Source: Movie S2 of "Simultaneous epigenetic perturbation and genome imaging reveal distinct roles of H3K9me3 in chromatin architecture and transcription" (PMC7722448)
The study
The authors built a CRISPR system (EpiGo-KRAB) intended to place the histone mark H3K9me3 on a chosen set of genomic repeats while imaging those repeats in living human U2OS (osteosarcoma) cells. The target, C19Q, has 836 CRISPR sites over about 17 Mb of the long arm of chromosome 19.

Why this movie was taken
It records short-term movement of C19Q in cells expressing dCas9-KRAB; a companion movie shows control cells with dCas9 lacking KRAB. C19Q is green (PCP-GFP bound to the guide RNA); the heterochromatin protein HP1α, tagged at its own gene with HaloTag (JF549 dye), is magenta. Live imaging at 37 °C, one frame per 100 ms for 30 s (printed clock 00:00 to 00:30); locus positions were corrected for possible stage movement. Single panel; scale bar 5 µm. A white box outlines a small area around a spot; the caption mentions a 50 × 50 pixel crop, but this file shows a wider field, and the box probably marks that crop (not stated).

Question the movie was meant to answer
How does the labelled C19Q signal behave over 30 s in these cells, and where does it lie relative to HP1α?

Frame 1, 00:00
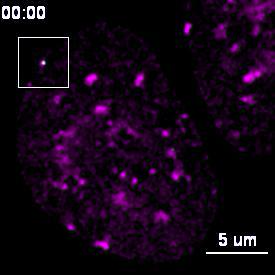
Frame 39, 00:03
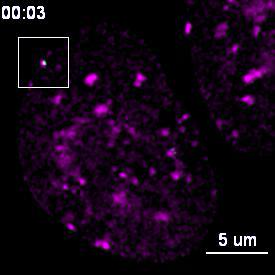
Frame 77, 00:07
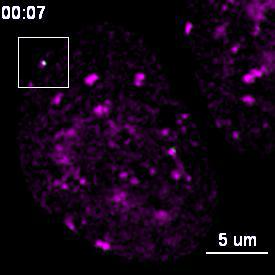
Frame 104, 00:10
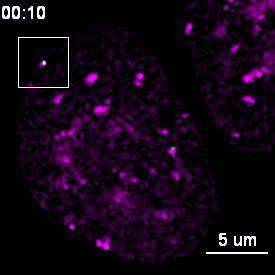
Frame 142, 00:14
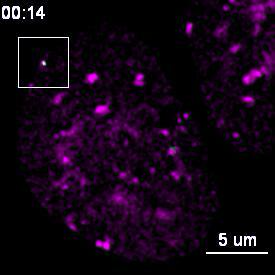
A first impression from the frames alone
A target spanning about 17 Mb stays one near-diffraction-limited spot for 30 s. Seen: the boxed PCP-GFP signal is a single compact spot in every sampled frame, with no splitting, spreading or satellites. My notes put its width at about 0.3 µm and its net shift at about 0.12 µm, most of it shared with both nuclei. Background: 836 sites lie over about 17 Mb. Inference: either the region is strongly compacted, as HP1α bridging after KRAB targeting could do, or GFP reports only a dense subset of sites while the rest lie below detection. The second option matters because a visible 'compaction' could partly be selective visibility. In the companion nucleus without KRAB (per my summary) the signal is several spots spread over about 2 µm, which makes the contrast notable, but that is one nucleus of each kind.

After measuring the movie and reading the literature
Labelled spot is smaller than 17 Mb allows
In one cell carrying the heterochromatin-inducing tool, one labelled chromosome 19 copy stays a single spot about 0.3 µm wide for 30 s, probably too small to hold all 17 million bases, so its width shows where visible target sites gather but not how compact the whole region is.

The tests that would settle this, calibrated GFP per copy and painting of all 17 Mb in the same cell, cannot be done on these files. What follows rests on one KRAB nucleus and one control nucleus.

The target repeat lies across about 17 Mb of chromosome 19. With plain dCas9 it appears mostly as scattered foci. With dCas9-KRAB, which depends on SETDB1 to gather the sites, it appears as a compact signal beside HP1α. Does one spot mean real compaction, or only the brightest part?

The observation holds for the boxed copy: one peak in 301/301 frames at thresholds 25-60, 291 x 241 nm, near the smallest control spot. Added test satellites show the limit: fainter than about 20% of the peak, or closer than about 0.4 µm, would be missed. The second copy is less clean, single in 242/301 frames, and its green rises nearly fourfold while the boxed one falls by a third, so brightness should not be read as dose. Drift is shared with the nuclei along x only; 79 nm remains against its own nucleus.

The control contrast is real but softer than described. None of three control signals is a stable single spot, yet one is a pair within 1 µm in x and y in 300/301 frames.

The whole region is very unlikely to fit in the spot. At an assumed mitotic density 17 Mb needs 0.7-0.8 µm. A condensed HP1-rich array of nearly 20 Mb is 1.01 µm long. In three of three displayed examples, painted pieces of only 1.1-2.4 Mb extend outside the GFP, though in other, fixed cells. Hi-C compartments along the arm look largely kept. So the GFP reports gathered sites, a visible subset, or both. I cannot choose: the boxed spot is about as bright as one control focus, but display scaling and clone differences could produce that.

The paper's clustering does not depend on this nucleus: about 90% of KRAB cells, 14% after SETDB1 knockdown, and Fig 3D-F already shows the single spot and low mobility. Its clustering score does use the same GFP label, so the visibility caution applies there too; the painted collapse of region 1 is independent of it. A non-specific focus is unlikely, about 10%. What remains new is a caution: the width of this spot should not be read as the compaction of 17 Mb.

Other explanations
Probabilities below sum to about 1 and name the main cause of the single spot.

1. Whole 17 Mb packed in the spot. For: one spot in 301/301 frames. Against: density estimate (36), 1.01 µm array (34), painted pieces outside GFP in 3 of 3 examples (35), compartments kept in Hi-C (40). About 3%.

2. Most target sites gathered in a core, intervening DNA outside. For: foci converge beside HP1α over 4 h in one displayed cell (27); SETDB1 dependence (13). Against: lower displayed green than 3 of 3 control signals (25), weak because of unknown scaling. About 42%.

3. Mainly a visible subset, with the rest dim, out of plane or unoccupied. For: boxed spot as bright as one control focus (39), satellites under 20% of the peak not detectable (18), second copy changes nearly fourfold in 30 s (25). Against: convergence in Fig 2A (27); late brightness of the second copy equals that of the control pair. About 43%.

4. Non-specific guide/PCP-GFP focus or bright granule at the margin. For: such foci occur without dCas9, including in U2OS (22); the spot is bright in every channel. Against: Fig 3D presents what looks like this same nucleus and spot as C19Q (20, 25), frame-to-frame red and green are uncorrelated (r = -0.03), it lies within the nuclear HP1α contour (18). About 10%.

5. Compression or deconvolution as the whole cause: both movies look processed alike, and the control resolves several foci. About 2%.

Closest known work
Nearest: PMC7722448 (source, opened). Same system, clustering claim, reduced mobility, single spot in Fig 3D. Differs: treats clustering as compaction and does not test GFP visibility or volume.

PMC6147918 (opened at passages): HP1-rich array of nearly 20 Mb, about 1.0 µm, larger when HP1 interactions are disturbed. Same genomic length and HP1 dependence; differs as a tandem transgene, and is 3-4 times wider.

PMC10022681 (opened at passages): chromosome 19 q arm locus distances in U2OS; tight packing at 25 Mb without KRAB.

PMC5863892 (opened at passages): tagged guides give non-specific foci, including in U2OS.

PMC7163299 and PMC13394403: listing only, not opened.

What is left as new: only the caution that the GFP width is too small to stand for 17 Mb, and a measured detection limit for this movie.

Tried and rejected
Repeated frames: none consecutive (2). Green saturation at the spot: none; red slight, 0-1.4 px (5). Splitting at seemingly elongated frames 150 and 225 (3): no aspect ratio >1.5 (25). Green-red crosstalk: slow traces correlate (r = 0.86) but frame-to-frame do not (r = -0.03; 12); slow co-decline is unexplained, bleaching of the boxed copy not excluded. A third faint copy as in Fig 3D: 28 grey levels, same as background, not confirmed (25).

RESULTS AGAINST MY READING: the second KRAB copy shows extra peaks >25 in 58/301 frames (39; some may be noise, as the spot-free area gave 0.14 such peaks per frame). The control pair satisfies a 1 µm limit in x,y in 300/301 frames (39), so a compact-looking copy is not confined to KRAB, although the paper scores about none in control; depth was not seen and it may be part of a copy. Residual shift of the boxed spot against its nucleus is 79 nm of 115 nm (18), so 'mostly shared' drift holds only along x. Second copy's MSD at 0.1 s (0.0065 µm²) is dominated by fit error, and the boxed control track jumped between spots (18), so mobility comparisons here are weak; HP1α foci in the KRAB nucleus range as widely.

